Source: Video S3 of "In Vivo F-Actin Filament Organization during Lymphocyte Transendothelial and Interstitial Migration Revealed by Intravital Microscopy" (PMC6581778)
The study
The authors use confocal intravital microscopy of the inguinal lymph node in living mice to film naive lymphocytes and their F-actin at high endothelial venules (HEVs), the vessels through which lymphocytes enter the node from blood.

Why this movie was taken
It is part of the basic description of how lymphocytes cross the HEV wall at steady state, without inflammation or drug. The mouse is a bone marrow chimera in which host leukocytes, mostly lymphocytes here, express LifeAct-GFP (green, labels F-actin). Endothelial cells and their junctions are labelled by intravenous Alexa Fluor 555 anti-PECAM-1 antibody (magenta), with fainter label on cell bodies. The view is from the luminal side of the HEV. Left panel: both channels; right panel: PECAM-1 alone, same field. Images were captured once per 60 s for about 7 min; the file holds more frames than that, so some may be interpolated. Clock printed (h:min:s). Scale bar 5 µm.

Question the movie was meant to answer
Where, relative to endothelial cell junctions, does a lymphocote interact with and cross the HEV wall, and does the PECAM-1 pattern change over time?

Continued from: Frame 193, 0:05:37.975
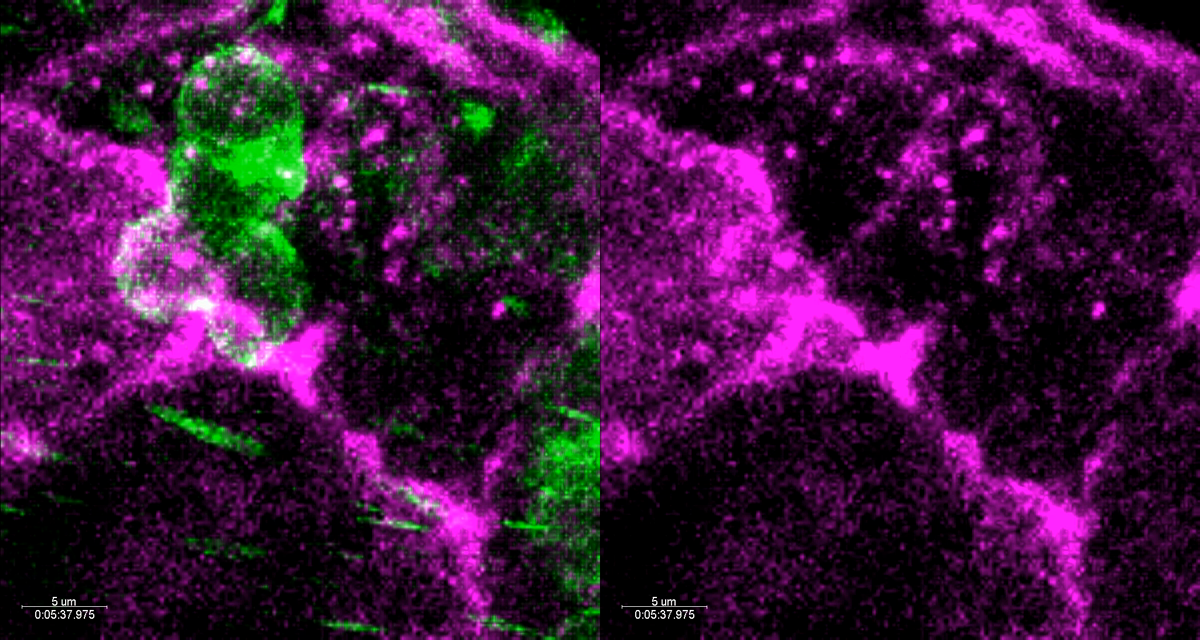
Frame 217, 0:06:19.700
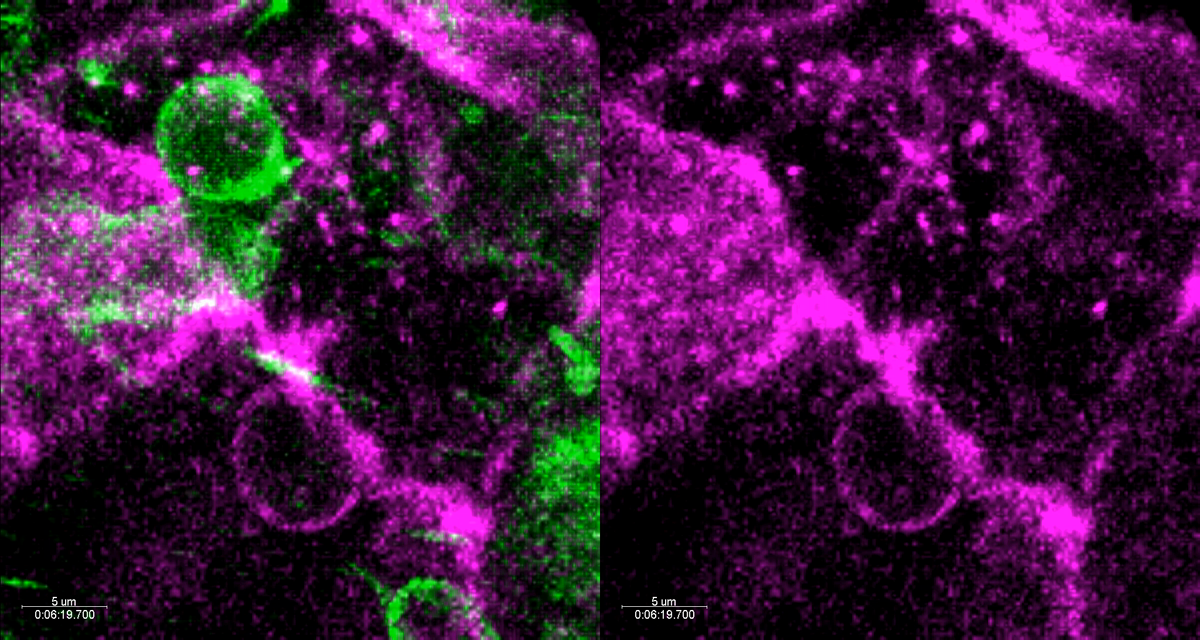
The lymphocyte at the three-cell corner has swung beneath the brightly labelled endothelial cell, leaving the original side about 42 s after the last capture. Diffuse F-actin now extends from a dim lobe at the corner across that endothelial cell for at least 15 µm, with no break between them. Endothelial PECAM-1 speckle lies across much of this profile, and PECAM-1 forms a nearly continuous thick band at the border. This fits one elongated lymphocyte crawling under a closed junction, with the dim lobe as its trailing part, though two overlapping cells remain possible. Entry beyond the endothelium is therefore likely, but passage through the outer sheath is not shown.

The second lymphocyte is now a distinct rounded cell about 7 µm wide, its crisp shell thickened into a dense crescent where it touches the dim lobe. The dip in F-actin between crescent and lobe suggests two cells in contact rather than one cell with a tail.

A new PECAM-1 ring, about 7 by 8 µm, abuts the junction in the neighbouring endothelial cell but carries no F-actin shell. Endothelial membrane may be wrapping a leukocyte lacking LifeAct, as chimeras can retain some; a PECAM-1-bearing leukocyte or a membrane fold could look the same. Its speckled interior does not show an open pore.

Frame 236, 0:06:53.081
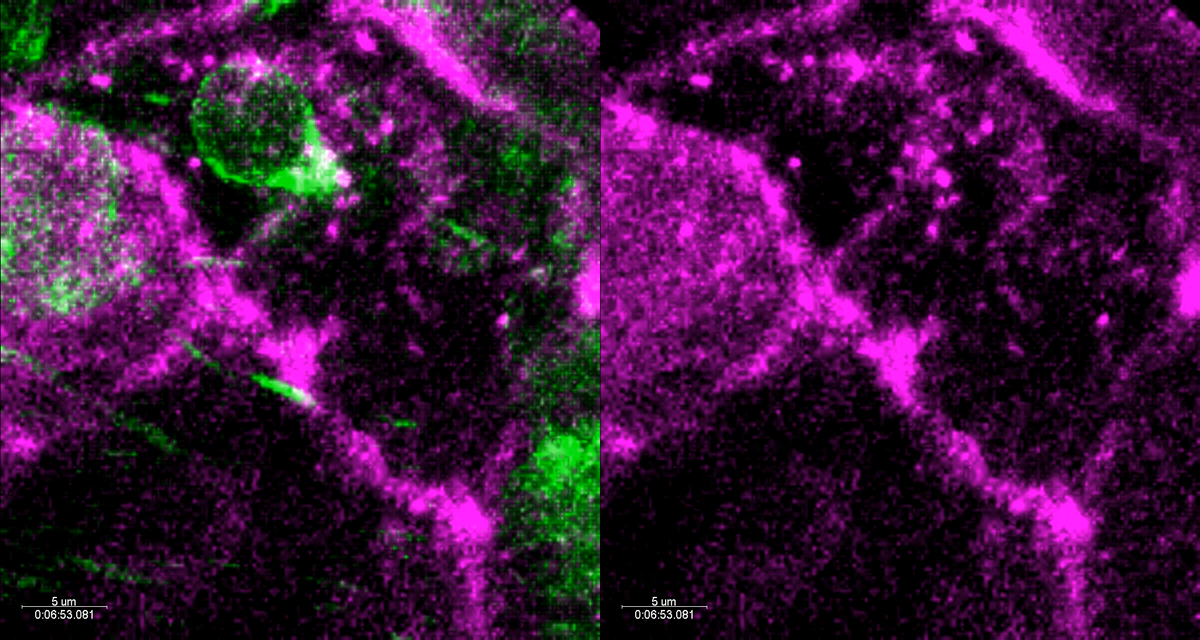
The two lymphocytes have separated and both have left the three-cell corner, so the endothelial border looks largely restored. Over the roughly 33 s since the last capture, the diffuse cell under or over the brightly labelled endothelial cell has drawn in its trailing lobe by about 7 µm and rounded up. PECAM-1 speckle still covers it, consistent with a lymphocyte crawling beneath the endothelium after crossing. The lobe's disappearance is therefore best explained by this cell retracting its rear, though a change in depth would look similar.

The rounded second lymphocyte has moved about 2 µm farther away, and its F-actin has shifted from a broad crescent to a dense pole overlapping PECAM-1 puncta near a faint border; this could be a rear being pulled in or a new front. A PECAM-1-poor area is exposed between it and the corner, but that area was dark in earlier captures too, so it is not evidence of a fresh pore.

The PECAM-1 ring has vanished, leaving the adjacent junction intact, as expected of brief endothelial wrapping or a transient fold. The sequence supports reversible junction opening around one lymphocyte, probable entry beneath the endothelium and crawling there, without showing the final step into the node tissue.

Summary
In a high endothelial venule, lymphocytes reshape their actin as they crawl and probe the endothelium, which must let them through and then close again. At 0:04–2:09, LifeAct-expressing lymphocytes came and went along a nearly fixed PECAM-1 mosaic. Two probed a long junction, shifting dense F-actin between poles from one capture to the next, with no resolved gap. By 2:30 the border had opened at a PECAM-1 spur, where it had thinned earlier. The gap grew from about 2 by 3 µm to 3 by 5 µm at 3:12, filled by F-actin and rimmed by displaced PECAM-1. It shrank to about 1 µm at 3:45 and was closed by 4:23. A stretched lymphocyte, probably the one that had crossed, then passed the neighbouring three-cell corner (4:23–6:20) while PECAM-1 there stayed closed, most likely crawling beneath it. By 6:53 it lay under or over the brightly labelled endothelial cell, apart from a second, ring-shaped lymphocyte. Held frames mean only twelve real captures, 33–42 s apart on the printed clock, and cell identity between them is inferred.

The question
Largely answered for one event. Lymphocytes contacted both junctions and cell bodies, but the one clear opening lay on a border, most likely between two endothelial cells and away from corners (2:30, 3:12). This favours paracellular passage, though a pore through a cell's edge is not excluded. PECAM-1 clearly changed locally: intact at 1:27, displaced into a rim at 3:12, nearly resealed at 3:45, and compact at 4:23–4:56. The wider mosaic kept its shape through 6:53. A rotated volume view of the 3:12 capture, in the paper's companion movie, shows the cell body bulging toward the blood and its thin lobe apparently nearer the tissue; most of the cell then lay on the lobe's side at 3:45. Entry is therefore more likely than exit, but is not followed in depth at other times. No second pore was seen at the three-cell corner, and one opening cannot establish a preferred route.

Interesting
1. The pore opened at a PECAM-1-rich spur present from the start, and a similar but thicker spur remained at 6:53. It could be a reusable exit site or a trace of earlier crossings. HEVs do have hot spots for crossing the endothelium (PMC9715433), and PECAM-1-rich junctional protrusions guide neutrophils in inflamed endothelium (PMC8437435). Low confidence here, from one event. Longer, faster volumetric imaging could test whether crossings recur at spurs more than chance predicts.

2. The border opened and closed within about two minutes, in line with the 1.5 ± 0.9 min measured for T cells crossing HEV endothelium (PMC9715433). PECAM-1 stood bright at the rim and then in a compact patch, so junctional membrane was probably displaced and regathered, rather than lost and rebuilt. Moderate confidence for displacement; the membrane source is unknown. Photobleaching endothelial-only tagged PECAM-1, alongside VE-cadherin, could separate displacement from new delivery and exclude lymphocyte PECAM-1.

3. After the pore closed, F-actin several micrometres wide crossed the border with PECAM-1 still in place, and PECAM-1 over the cell was raised. This fits crawling in the channel beneath the endothelium, as described in other HEVs (PMC9715433). Moderate confidence; depth is not shown in this movie. Side views of each capture, with the outer reticular sheath labelled, would settle it.

4. A PECAM-1 ring without an F-actin shell appeared at 6:20 and was gone by 6:53. Endothelial membrane may have wrapped a LifeAct-negative leukocyte; a fold or a PECAM-1-bearing leukocyte could look alike. A similarly made movie from the paper also shows PECAM-1 arching around a profile without F-actin. Low confidence. Labelling all leukocytes and endothelial actin or membrane in three dimensions would distinguish them.

